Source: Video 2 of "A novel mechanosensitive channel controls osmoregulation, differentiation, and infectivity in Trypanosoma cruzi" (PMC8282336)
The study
The authors study TcMscS, a putative mechanosensitive ion channel of Trypanosoma cruzi, the flagellated protozoan that causes Chagas disease. They target its gene with CRISPR-Cas9 and compare the mutants with control parasites in growth, shape, movement, volume control, calcium and infection.

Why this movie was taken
It is the control half of a pair on motility; the companion, Video 3, shows TcMscS knockout epimastigotes. Here the cells are live epimastigotes (the form that replicates in the insect gut) of the Y strain, expressing Cas9 and a scrambled guide RNA, so the channel gene is not targeted. Single greyscale panel of transmitted light with no fluorescent marker shown; probably DIC on an Olympus IX83, which the methods give for live video, though not for this file by name. The methods describe live video of cells loosely attached to poly-L-lysine-coated glass under osmotic stress; whether that applies here is not stated. Frame interval, duration and scale are not given; many frames in the file are repeats.

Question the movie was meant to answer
How do control epimastigotes move, as a reference for the knockout?

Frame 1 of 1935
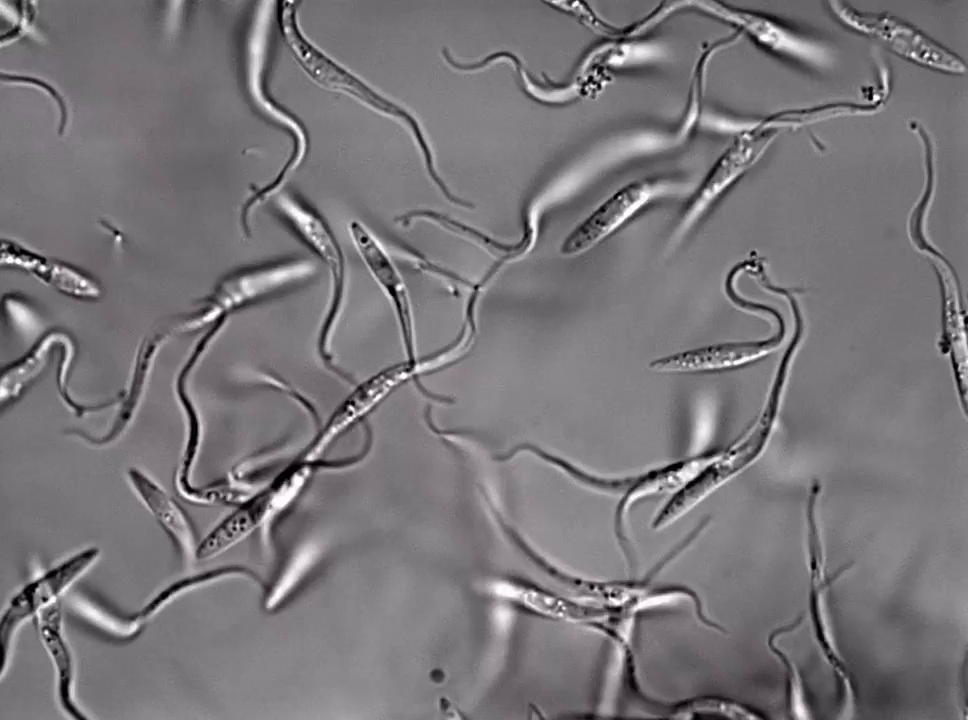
These are epimastigotes, the dividing insect-gut form of *T. cruzi*, each a spindle of cytoplasm with a single flagellum leading from its anterior end. A corset of microtubules under the membrane holds the spindle shape yet lets it flex. The flagellum emerges from a pocket beside the kinetoplast and runs attached along the anterior body before continuing free. In trypanosomatids, dynein-driven bends usually travel from tip to base and pull the cell flagellum-first, while base-to-tip waves help it reorient. These controls keep an intact TcMscS gene, so their beating sets the reference for asking whether losing a putative mechanosensitive channel, which could affect volume and calcium, alters movement.

At this moment the cells look elongated and structurally intact, with tapered posterior ends, no obvious swelling or rounding, and granules that are probably reservosomes, acidocalcisomes and lipid stores. Many flagella hold curves or S-bends, consistent with beating, though one frame cannot show whether they move or which way waves travel. Several cells are sharp along the flagellum while the body blurs out of the focal plane, suggesting that some are held near the glass by the flagellum with their bodies tilted away. Small clumps cling to a few flagellar tips, probably adherent debris. If cells are tethered, beating would bend or swing them more than carry them forward.

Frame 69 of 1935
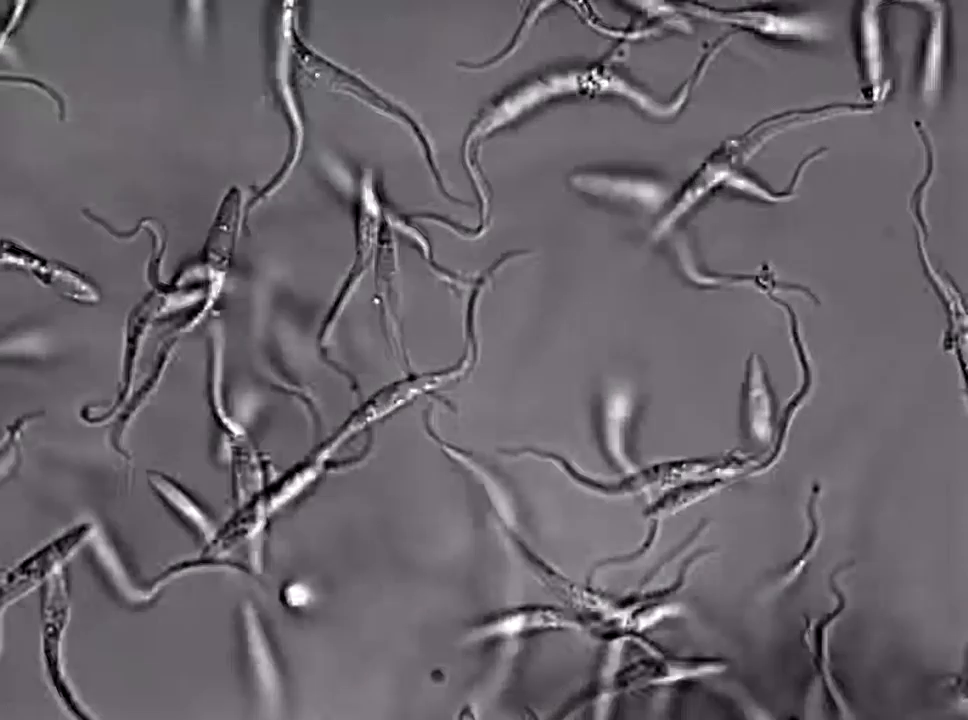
The flagella are actively beating, but much of their work goes into swinging bodies around fixed points rather than carrying cells away. The clearest case is the epimastigote whose flagellar tip sits at a small clump: the clump barely moves while the body sweeps from one side of it to the other and back, passing out of focus as the flagellum unbends and recurves. A second flagellum, from a cell below, ends at the same clump. On the other side of the field, another cell throws its flagellum into a tight loop near its distal end and carries its body over to a neighbour. The clumps stay put, so they probably mark adhesion sites on the glass rather than loose debris.

Dynein sliding probably drives these bends, with elastic recoil and drag from neighbours contributing; the sampling is too coarse to give wave direction. One body now appears as a bright disc beyond its flagellum, probably a spindle viewed end-on rather than a swollen cell. What looked like one long central cell is at least two spindles lying along each other, and these and several other cells hardly shift, so activity varies among these controls, perhaps with how firmly each is attached.

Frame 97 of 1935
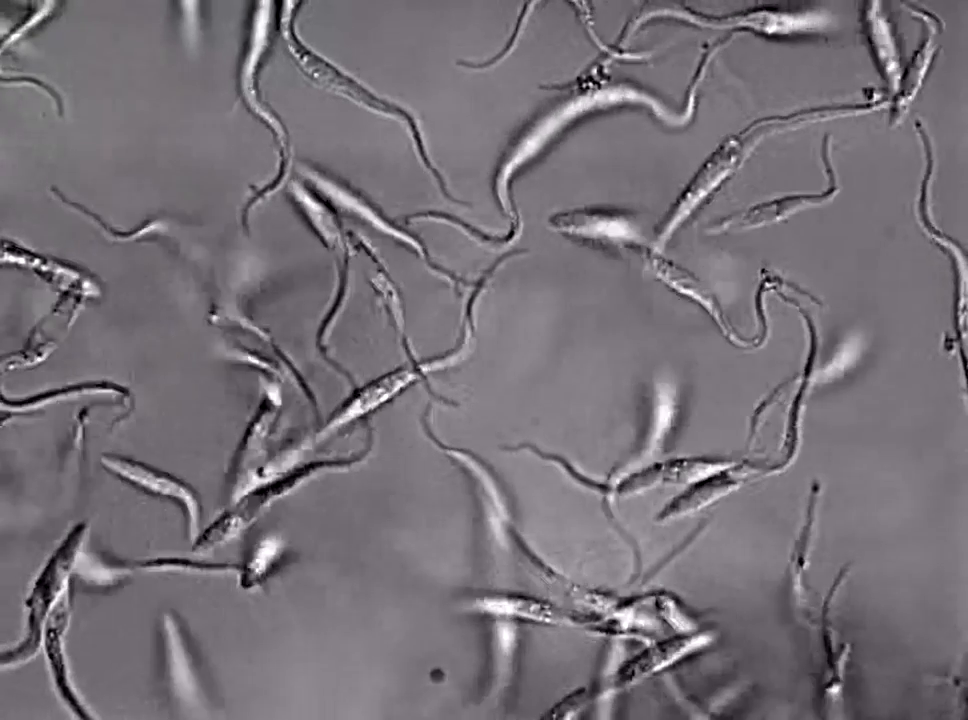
Some epimastigotes are now moving or regrouping, while others keep swinging from a held flagellum, so the earlier emphasis on tethering covers only part of the population. The entwined group left of centre sinks out of focus and comes apart, and a newcomer near the edge folds its flagellum into a hairpin that is gone a few frames later. Such a tight bend shows how flexible the flagellum is; dynein sliding probably forms it, with axoneme and paraflagellar rod elasticity helping it unfold.

The tethered cells reverse repeatedly. The lower-left epimastigote alternates between a sharp V and a straighter reach, returning to similar poses, which suggests cyclic active bending rather than drift. At the small clump, the flagellum curls into a U as the body swings into focus, its anchor unmoved. The bright disc has opened into a tilted spindle, supporting the end-on reading over swelling. The overlapping spindles in the centre stay largely in place, so attachment still limits any comparison of swimming speed.

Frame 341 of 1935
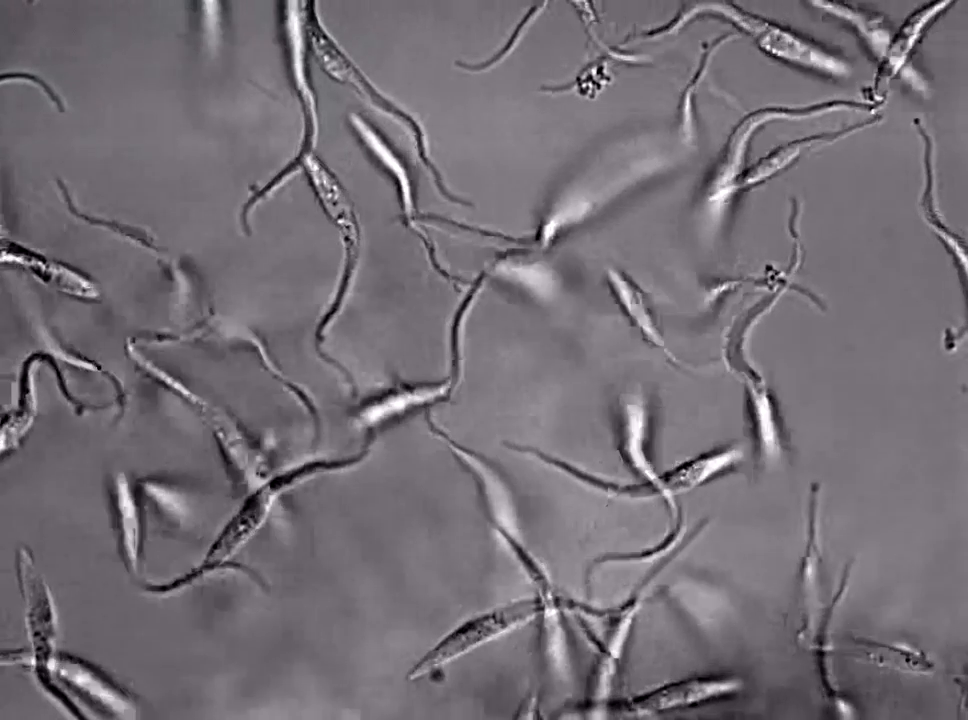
The epimastigotes keep cycling through bends around persistent contact points, with little net travel. At the small clump, the two flagella stay on their shared anchor: one cell swings up and away while the other straightens below it, then bends. The overlapping central spindles now come apart early in the interval. The granular lower one keeps its place, with its flagellum running beneath the other; the upper one draws up toward its own flagellar end and tilts, so these are two cells that lay together and not one long or dividing cell. The lower-left cell straightens, tips nearly end-on and folds back into a V, its flagellar end staying close to one spot, as repeated dynein-driven bending against an adhesion would produce.

The thick arched cell in the upper centre tilts out of focus and stays there, though the thin processes at both its ends remain near the glass. Two opposed flagella would fit late cytokinesis, but overlapping cells could look the same.

In the central gap, a newly arrived epimastigote swings into focus and then turns back and forth with the end of its flagellum repeatedly meeting the neighbour on its right. It looks held or caught at the tip, rather than swimming. Bodies remain slender, without obvious swelling.

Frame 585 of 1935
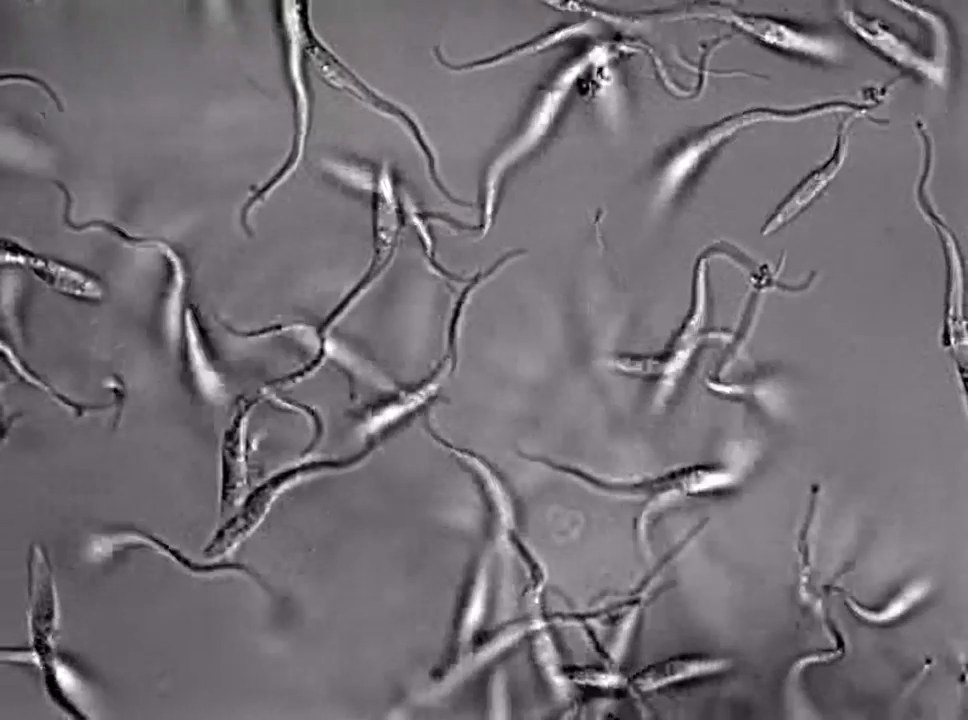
The epimastigotes remain tip-held, and a new contact persists through much of this interval. In the open centre, a fine filament appears with its end fixed at one spot while the rest fades out of focus. This is probably a flagellar tip meeting the glass with its body above. In the insect, epimastigotes attach to the hindgut cuticle by the flagellum; here poly-L-lysine, if used, could also hold it.

The thick arched cell keeps its lower contact while its body swings up to the granular clump. A curved flagellum still reaches its former far contact, so two opposed flagella remain possible, but overlap with another cell does too.

Left of centre, two granular bodies come to lie in a V with their posterior ends together. That resembles late cytokinesis, but they earlier crossed elsewhere, favouring simple contact. The lower-left cell still alternates between folded and extended poses, consistent with continued dynein-driven bending and little net travel.

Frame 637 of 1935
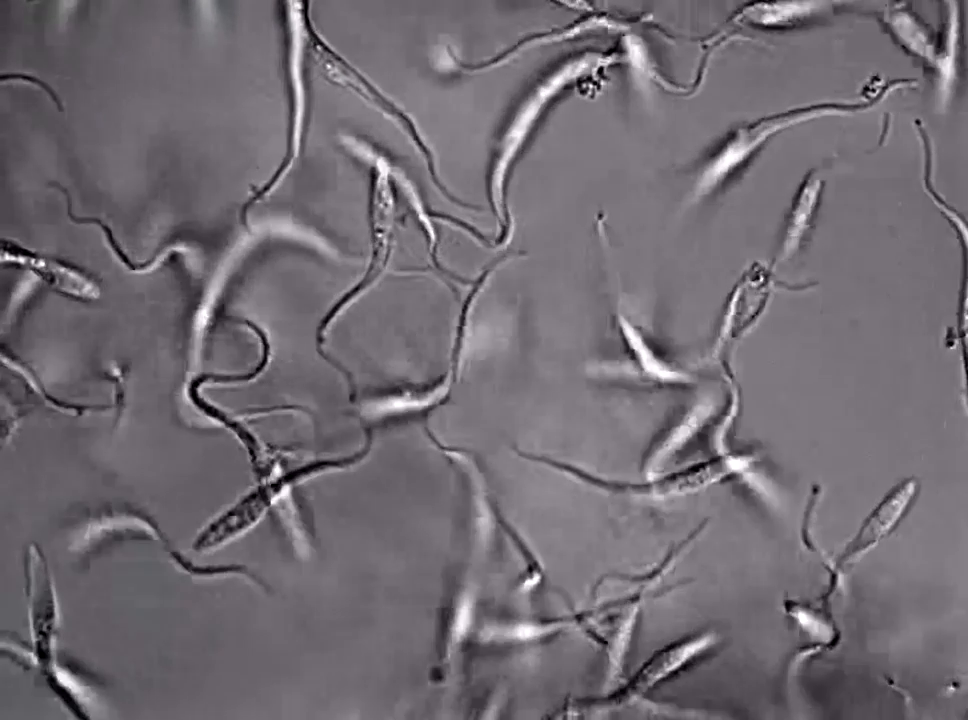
The left-of-centre group shows a tip-held flagellum bending through large shapes. The dark-bodied cell hooks its flagellum into a hairpin, swings it toward the left-hand neighbour and back, then folds it into an S, yet the end of the flagellum keeps returning to one spot while the body rocks over the entangled cells below. Dynein probably drives these bends, and with the tip held and neighbours in the way, the thrust goes into turning the body instead of moving the cell forward. Its posterior has also slipped off the neighbour's tip, further favouring contact over cytokinesis.

A newcomer arches into the group early in this interval, its body staying above the focal plane as its own flagellum reaches past the first one to a place among the others, perhaps by chance contact.

In the open centre, the fine filament now leads from its fixed tip into a bright body, supporting the earlier reading of a tip-held flagellum. The lower-right cell swings upright into focus, still a slender spindle, so mobility here mostly means pivoting.

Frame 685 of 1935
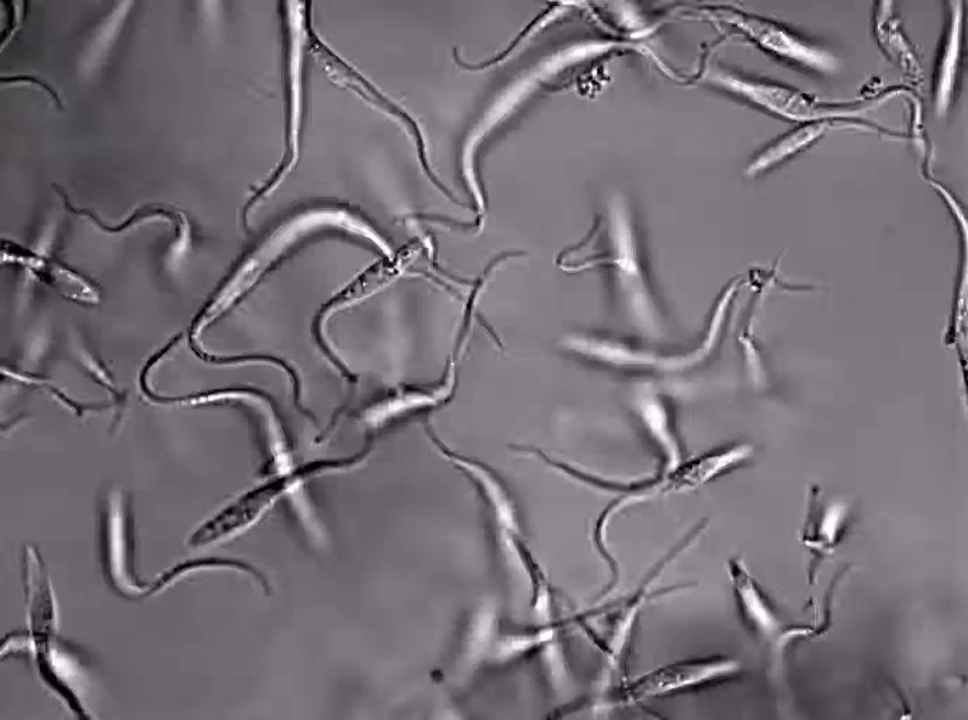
The epimastigotes keep pivoting around contacts, and one beneath the central horizontal cell gives a clear view of repeated bending. The flagellum of the cell crossing it bends first to one side, then to the other, often between neighbouring images, while its distal end stays near one place and the body rocks above. The same place has been in use since the start, so this is a lasting contact with the glass or with the tangled flagella there.

In the open centre, the tip-held cell swings its body from below the contact to above it, and its flagellum folds into a hook. Dynein-driven bending probably powers the turn, with the tip as hinge.

Left of centre, two opposed cells are now clearly distinguishable: the arched newcomer sends its flagellum down through the group, while the steeply tilted dark-bodied cell folds its own into an S, a narrow V and a hook, its end still close to the earlier spot. The two flagella cross but bend independently.

The lower-right cell folds back over its flagellum, then tips nearly end-on. Bodies seen in focus remain slender, without obvious swelling.

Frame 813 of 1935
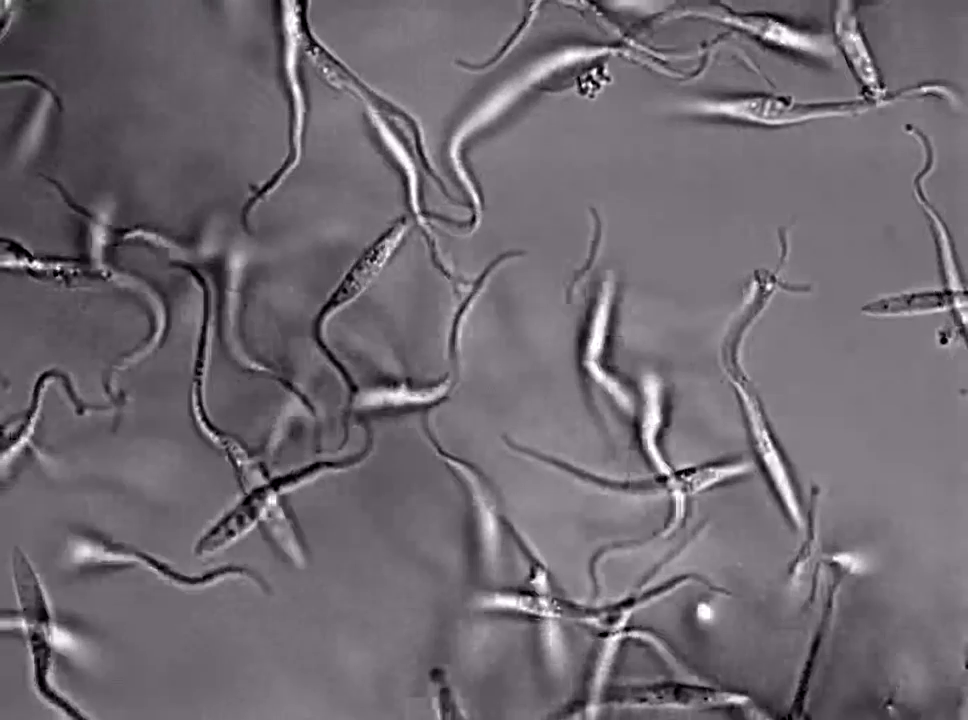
Most epimastigotes keep pivoting on lasting contacts, but one near the right edge now makes real net progress. It leaves the tangle beside the clump-bearing cell and shifts by more than its own body length toward its flagellar end, bringing its body across a neighbour. In several images its flagellar tip is plainly free, hooking and straightening ahead of the body as the cell advances, so this is probably flagellum-first swimming; other recordings also find epimastigotes pulled along their long axis by the flagellum [PMC4636178]. Only late does its leading end meet the neighbour at the edge. Contacts here can therefore be reversible.

The tip-held cell in the open centre folds over, then hangs back below its unchanged contact with a sharp kink. Left of centre, the looped flagellum straightens and for a while reaches beyond its usual end point, while the arched newcomer tilts out of focus, its flagellum still reaching into the group. Dynein-driven bending probably powers both changes, with axonemal elasticity helping to open the loop.

Beneath the central horizontal cell, the S-shaped flagellum loses focus and returns with its end nearby, supporting a lasting contact. The horizontal cell itself barely moves.

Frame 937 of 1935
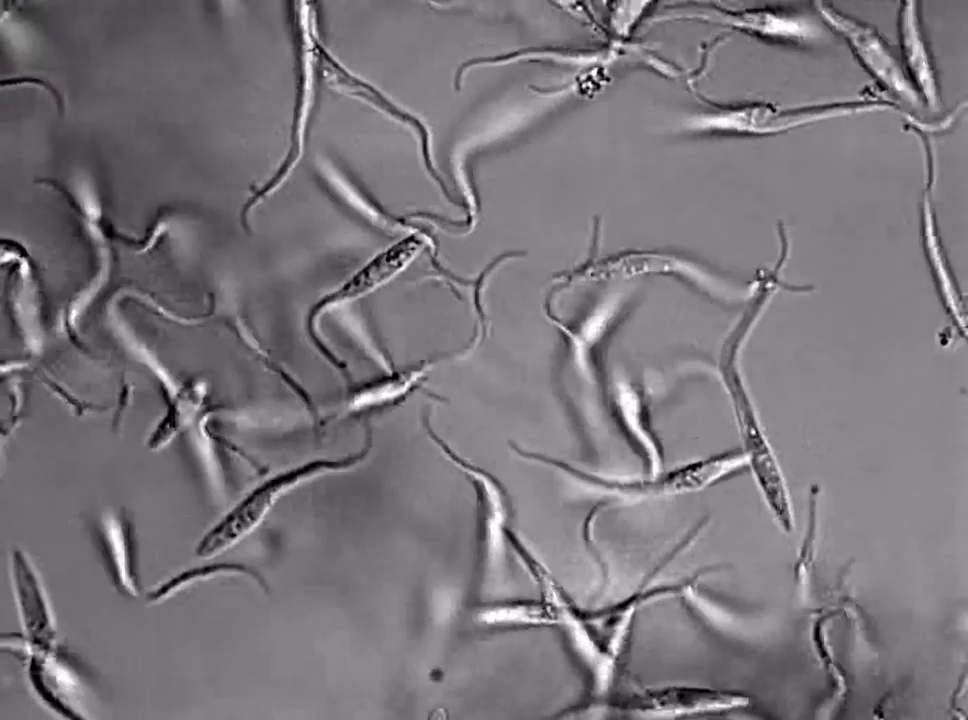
The epimastigotes keep turning about held flagella. In the open centre, the cell anchored at the small clump swings back into focus: its flagellum bridges from the clump, and its body comes to lie over the fixed end of the fine filament. The filament's own cell is still visible beneath it, so two tip-held cells now overlap across the gap. Dynein-driven bending with each tip as hinge would explain both.

Near the right edge, the cell that had moved toward its flagellar end creeps on and disappears at the border, in keeping with flagellum-first progress, though it lies against a neighbour that could now pull it.

In the lower group, a cell seen nearly end-on tips down until its body meets another's in a V with flagella spread apart. This resembles late cytokinesis, but its separate approach favours contact.

The left group reshuffles most, its long arched cell leaving its former pose. The central horizontal cell still keeps its place while the cell crossing it rocks. The lower-left cell folds back into its V.

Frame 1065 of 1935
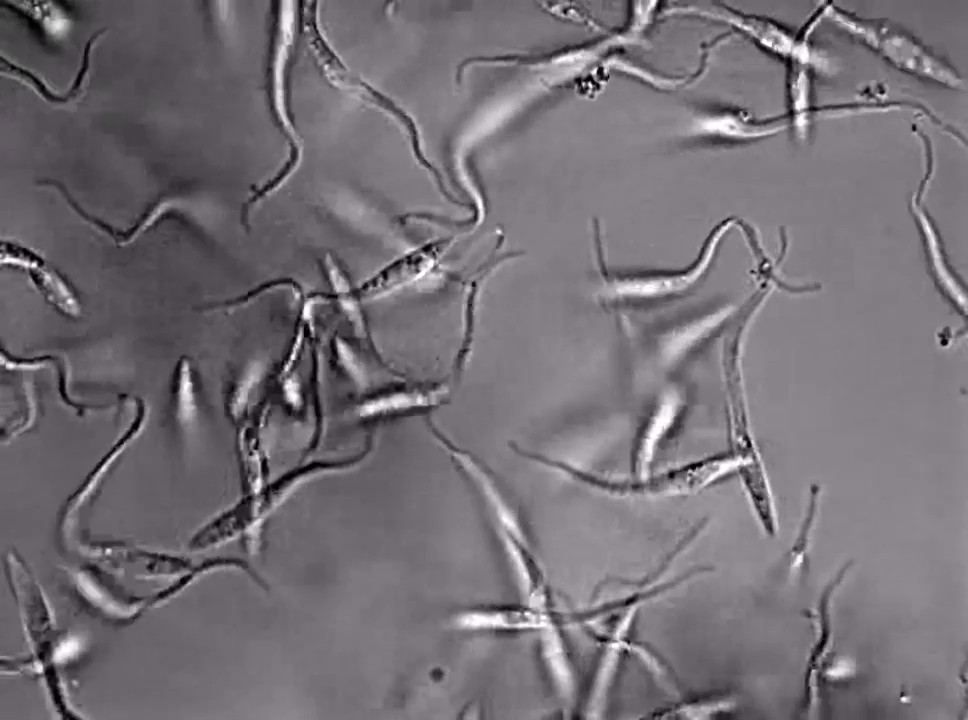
The small clump, shared by several flagellar tips, behaves like a working hinge. The epimastigote anchored there swings its body from beside the clump to above it, stays there for a while with its flagellum nearly straight, then swings back and arches the flagellum. Dynein-driven bending probably powers the swings; drag from neighbours may add to them. The neighbouring fine filament also keeps its fixed end.

In the left group, a granular cell comes to lie across the dark-bodied one and pivots there without leaving. Late in the interval, an S-bent cell probably sweeps its body down toward the lower-left cell, with its flagellum still reaching the same cluster of tips. The sampling is too coarse to follow every body with certainty.

The lower-left cell alternates between V and extended poses again. In the lower group, the V-shaped pair no longer meets in view while its flagellar tips stay put, further favouring contact over cytokinesis.

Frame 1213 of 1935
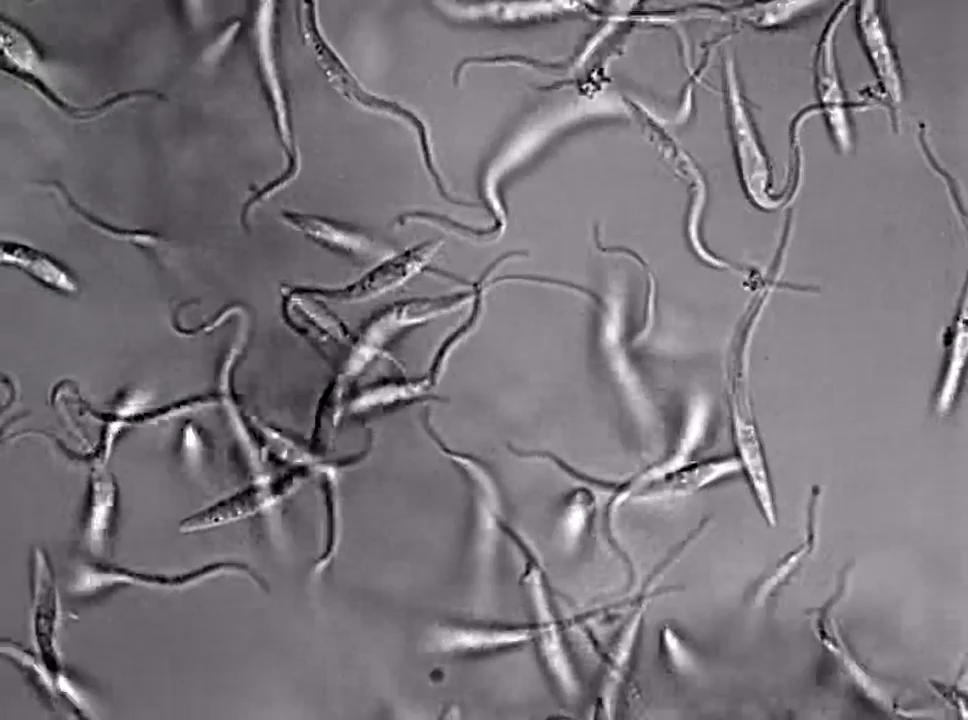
The left group now gives a clearer view of one flagellum at work. A cell crossing the dark-bodied epimastigote keeps its body near that crossing while its flagellum changes from an S to a hook, leaves focus, and returns with a curled end. Through most of these shapes the flagellar end comes back to one spot, so the tip is probably held there and the curls form between tip and body. Dynein probably drives these bends, and the contact would absorb the thrust.

The S-bent cell that swept toward the lower left is back among the group early in the interval, its flagellum still reaching the left-hand cluster, so that sweep was a tethered swing.

At the small clump, the body rises from beside the contact to above it and keeps changing angle. Near the upper right, a cell seen nearly end-on pivots into focus as its flagellum folds into a deep U, the far end staying near a clump. Again, large bends produce little net travel, and bodies in focus remain slender.

